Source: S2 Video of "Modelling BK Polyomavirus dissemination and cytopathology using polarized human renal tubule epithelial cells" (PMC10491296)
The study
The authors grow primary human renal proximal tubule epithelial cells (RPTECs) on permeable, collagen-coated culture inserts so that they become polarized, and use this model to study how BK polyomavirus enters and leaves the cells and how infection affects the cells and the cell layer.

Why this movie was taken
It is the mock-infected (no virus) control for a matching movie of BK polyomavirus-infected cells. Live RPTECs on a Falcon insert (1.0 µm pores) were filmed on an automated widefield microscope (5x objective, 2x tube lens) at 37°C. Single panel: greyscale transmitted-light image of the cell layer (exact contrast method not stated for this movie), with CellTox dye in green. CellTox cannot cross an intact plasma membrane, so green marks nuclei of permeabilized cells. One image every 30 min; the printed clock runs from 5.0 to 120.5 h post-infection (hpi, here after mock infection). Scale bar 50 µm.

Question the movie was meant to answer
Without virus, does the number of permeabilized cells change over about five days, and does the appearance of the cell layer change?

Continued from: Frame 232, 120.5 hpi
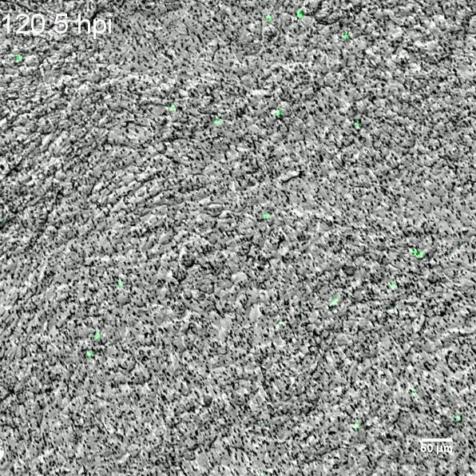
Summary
Proximal tubule cells form a polarized sheet whose sealed junctions separate lumen from blood side. CellTox reaches DNA only where a plasma membrane has failed, so labelled nuclei record past deaths as well as new ones. At 5.0 hpi the confluent layer already carried about 25 labelled nuclei, and no new membrane failure was visible in the open area through 16.5 hpi. A bubble hid part of the layer until it was gone by 19.0 hpi, leaving no evident gap.

About eight probable deaths followed, scattered in time: at 20.0, 43.5, 47.0, 50.5, 59.5, 60.5, 111.5 and 114.5 hpi. Two appeared beside old corpses, but none started a spreading patch. A shift of about 310 µm, over half of it in one jump at 53.5–54.0 hpi, carried the filter pores with the corpses, so the insert moved. Against the pores, corpses moved locally in different directions throughout. Upper-left cells bundled by about 89 hpi, formed a curved swirl near 101 hpi and lay in parallel rows by 108.5 hpi, so the closed layer probably kept remodelling.

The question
Without virus, permeabilized cells did not accumulate: labelled nuclei went from about 25 at 5.0 hpi to about 20 at 60.0 and 19 at 120.5 hpi. In the paper's infected companion movie, labelled spots counted the same way stay near 10 until about 55 hpi, then reach about 30 at 65, 80 at 85 and 400 at 120 hpi. The mock layer stayed confluent without visible gaps, though cell alignment and relief changed, notably at 89–118 hpi. The movie answers clearly that there was no large rise in death or breakdown of the layer, but only partly on exact numbers. The bubble (5–16.5 hpi), the field shift, fading DNA signal and departures mean the counts do not follow one fixed set of cells. Stable appearance does not show that junctions stayed tight, and there is one field per condition without replicates.

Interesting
1. Dead nuclei linger unequally. Several labelled at 5.0 hpi can be matched through the shift to 120.5 hpi, while one labelled at 50.5 hpi was gone by about 71. Some corpses may escape extrusion or uptake, or stick to the apical surface. Persistence is fairly certain; location is not. Confocal z-stacks with ZO-1 and a membrane marker, plus an apical wash, would test this.

2. The layer moves in slow local flows. From 60 hpi, corpses near the top kept rising while one at lower right moved steadily the opposite way, each by roughly 50–70 µm in 60 h. Surrounding cell texture tended to move with the corpses, which supports a living sheet carrying them; before 45 hpi that agreement was not detected, so sliding remains possible then. The left pair's spacing still went 33, 48, 37, then 55 µm. Track live nuclei with a far-red histone reporter, with and without a myosin inhibitor.

3. An unlabelled dark rounded body appears by about 77 hpi, dims around 103–109 hpi and darkens again by the end, within about 12 µm of one place. It could be a bulging intact cell, a blister or trapped debris; low confidence. It lasts too long for ordinary mitosis. A histone reporter and z-stacks would distinguish these.

